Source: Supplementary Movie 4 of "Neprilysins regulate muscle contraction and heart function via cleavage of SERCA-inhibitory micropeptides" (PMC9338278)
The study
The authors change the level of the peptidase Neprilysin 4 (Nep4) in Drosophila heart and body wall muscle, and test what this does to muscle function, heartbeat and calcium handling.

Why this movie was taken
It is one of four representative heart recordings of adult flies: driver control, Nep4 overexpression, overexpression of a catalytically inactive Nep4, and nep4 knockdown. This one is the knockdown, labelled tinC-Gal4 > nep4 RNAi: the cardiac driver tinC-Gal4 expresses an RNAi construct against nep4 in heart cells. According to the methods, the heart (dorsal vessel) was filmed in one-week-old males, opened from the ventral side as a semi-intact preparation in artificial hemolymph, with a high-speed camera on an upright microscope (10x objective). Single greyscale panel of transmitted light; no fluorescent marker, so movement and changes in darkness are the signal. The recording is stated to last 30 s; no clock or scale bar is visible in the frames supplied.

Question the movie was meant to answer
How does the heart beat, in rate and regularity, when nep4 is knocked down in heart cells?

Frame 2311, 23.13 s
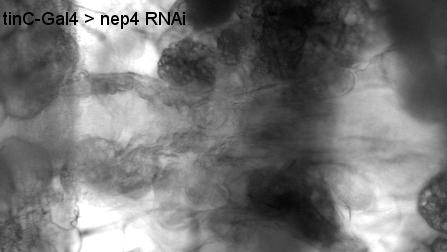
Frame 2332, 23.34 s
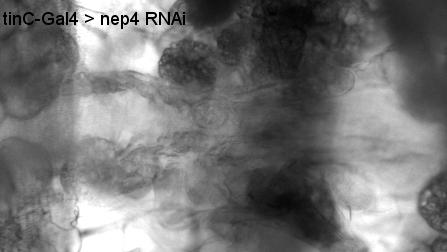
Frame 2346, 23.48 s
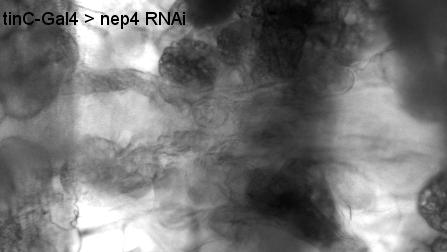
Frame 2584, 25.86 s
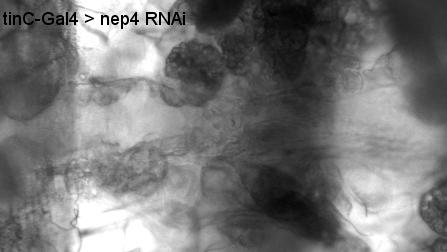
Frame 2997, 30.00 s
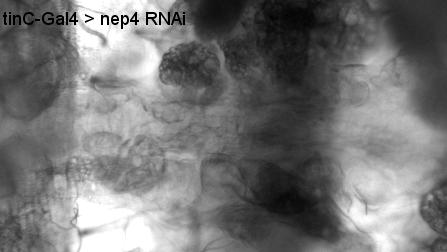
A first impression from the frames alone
Restart beats run in reversed mechanical order, as if a different pacemaker site takes over after each arrest. Ordinary beats run rest, lengthwise stretch, closure. In the beats ending both arrests (closures at 19.63 and about 25.7 s), in the next two after the second arrest (about 26.4 and 26.9 s) and in a shallow beat near 9.1 s, the lengthwise slide peaks after closure. The usual order is back by 20.54 s and by about 27.6 s. Adult fly hearts are known to alternate between anterograde and retrograde beating from opposite ends. The arrests may therefore be gaps between a failing dominant pacemaker and a slower escape site, rather than simple silence of one site. This is inference: the wave itself is not visible in one segment, and an already stretched wall after an arrest could hide the early slide.

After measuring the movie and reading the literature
Stalled fly hearts restart beating from opposite end
In two fly hearts with altered Neprilysin 4 levels, the first beat after each of three long stops swept along the tube opposite to the beats before the stop, while two hearts that never stopped kept one direction.

An adult fly heart is a tube that squeezes in a travelling wave. The first reader saw that beats ending long stops in this nep4-knockdown heart seemed to run in reverse mechanical order, and suggested that another pacemaker takes over.

First, what is missing. These files show movement only, in part of one heart per genotype, at 60 ms per sample. Where a beat starts, why a site stops and whether Nep4 matters could not be tested, and no control heart paused.

The reader's marker holds in three of five beats. The granular cell slides right after closure at 9.1, 26.3 and 26.8 s, but before it in both restart beats, where the wall had already drifted during the pause.

I therefore timed wall closure across the field. Twenty-eight of 35 beats run left to right. Seven run right to left, including all five named by the reader, with signs unchanged in nine placements of the measuring bands. Two further beats, at 4.3 and 7.1 s, look reversed by this measure but not by either motion loop, so I leave them open. A cruder motion-energy check agrees in six of seven reversed beats but also misreads seven of 28 ordinary ones.

The other movies repeat the pattern. In the Nep4-overexpressing heart, ten of ten beats before an 18 s arrest run left to right and five of five after it run right to left, the last one weakly. The control and inactive-enzyme hearts never stop and never change direction in 46 and 50 beats. So three of three arrests, in two animals, end with a reversed beat, while four gaps of about one second in the knockdown do not.

This fits two initiation regions on opposite sides of the field. Whether one fails and the other escapes is less clear. Both arrest-free hearts beat right to left throughout, the same direction as the restart beats. If the flies were mounted alike, the hearts may simply have been switching between their two normal modes, with a long pause at the switch. Against a plain switch, the knockdown heart reverts after one beat and later after three. Small movements during the first arrest leave room for a blocked, still-firing site.

The paper reports the long periods and arrests, but its traces and scores cannot show direction, and the passages read, Fig. 1, the review file and the supplement do not mention it. Reversal is known in insect hearts; mosquito abstracts describe it. What remains new is narrow: reversal coupled to three arrests in two hearts. Whole-heart calcium recording through pauses, with control hearts made to pause, would decide it.

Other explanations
1. Ordinary periodic reversal of the adult fly heart, with the arrest being the switch pause. For: such reversal is established knowledge (not opened here); in overexpression the direction stays switched for 5/5 beats; the restart direction equals the direction of both arrest-free hearts. Against: in the knockdown one reversed beat at 19.5 s is followed by the usual direction 1 s later; 0 of 96 beats switch in the arrest-free hearts, although 30 s per fly is too short to rule it out. About 0.45; it needs the same two sites but no failure and no Nep4 role.

2. Over-stretched wall hides the early slide. For: before both restarts the granular cell and upper wall had drifted several pixels, and the slide marker fails just there. Against: the beats at 9.1, 26.3 and 26.8 s reverse after intervals of about 0.5-0.7 s, and cross-field timing also flips. About 0.07 as the whole explanation.

3. Conduction or exit block of a still-firing site. For: small repeated movements during the first arrest at 16.4, 17.1 and 17.9 s. Against: the movement map includes fat and body wall, and the second arrest is still. About 0.15.

4. Body or focus shift at the right edge mimics early right motion. For: the right region drifted before 9.1 s and at 26-27 s, exactly at reversed beats. Against: 9 of 9 band placements keep the sign (35/35 beats), and another fly's movie shows the flip. About 0.09.

5. Sampling alias at 60 ms. Against: 28 ordinary beats at many phases keep one sign, as do 96/96 beats in two other movies. About 0.03.

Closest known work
PMC9338278 (source, opened) is the nearest paper opened: same movies and arrests; no beat direction. New beyond it: the direction flip at 3 of 3 arrests.

PMC2932686 (opened for direction words only): mechanical stress causes pauses in the Drosophila heart. Same: arrests. Differs: larval system, mechanical trigger, no passage on direction of beating.

PMC6121077 and PMC2944847 (search abstracts only): mosquito hearts periodically alternate anterograde and retrograde contraction. Same: one tube, two directions. Differs: mosquito; no arrest-linked reversal in the abstract.

PMC13542457 (abstract only): matrix proteins change contraction direction in infected mosquitoes. Differs: species, no arrest.

PMC6337577 (opened for direction words, a check, no match): Drosophila cardioactive peptides. PMC8623483 (opened): review; only pacemaker hit concerns the human heart. PMC3789689 (abstract opening only): SERCA disruption in adult flies; direction not checked.

From memory, not found by search and so not tested: adult Drosophila heartbeat reversal (Wasserthal 2007) and glutamatergic control of retrograde beats (Dulcis and Levine). They may already describe pauses at reversals.

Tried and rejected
Lumen-width half-level trace: distorted by tissue texture at closure. Tracking of the right-hand cell hit its search limit and was dropped. Block-wise systole projection: left-right order shifts in most flagged beats, but the rightmost block is early in ordinary beats too; replaced by optical flow. Two runs crashed on empty weights or the line fit and were rerun in corrected form. Motion-energy timing: negative in 6/7 reversed and 7/28 ordinary knockdown beats; in overexpression positive in 9/10 before and negative in 5/5 after the arrest; not run on the two arrest-free movies. Not possible here: calcium imaging, whole-heart view, a control heart that pauses, the skipped frames of the main movie. The search did not find the classic fly reversal papers.

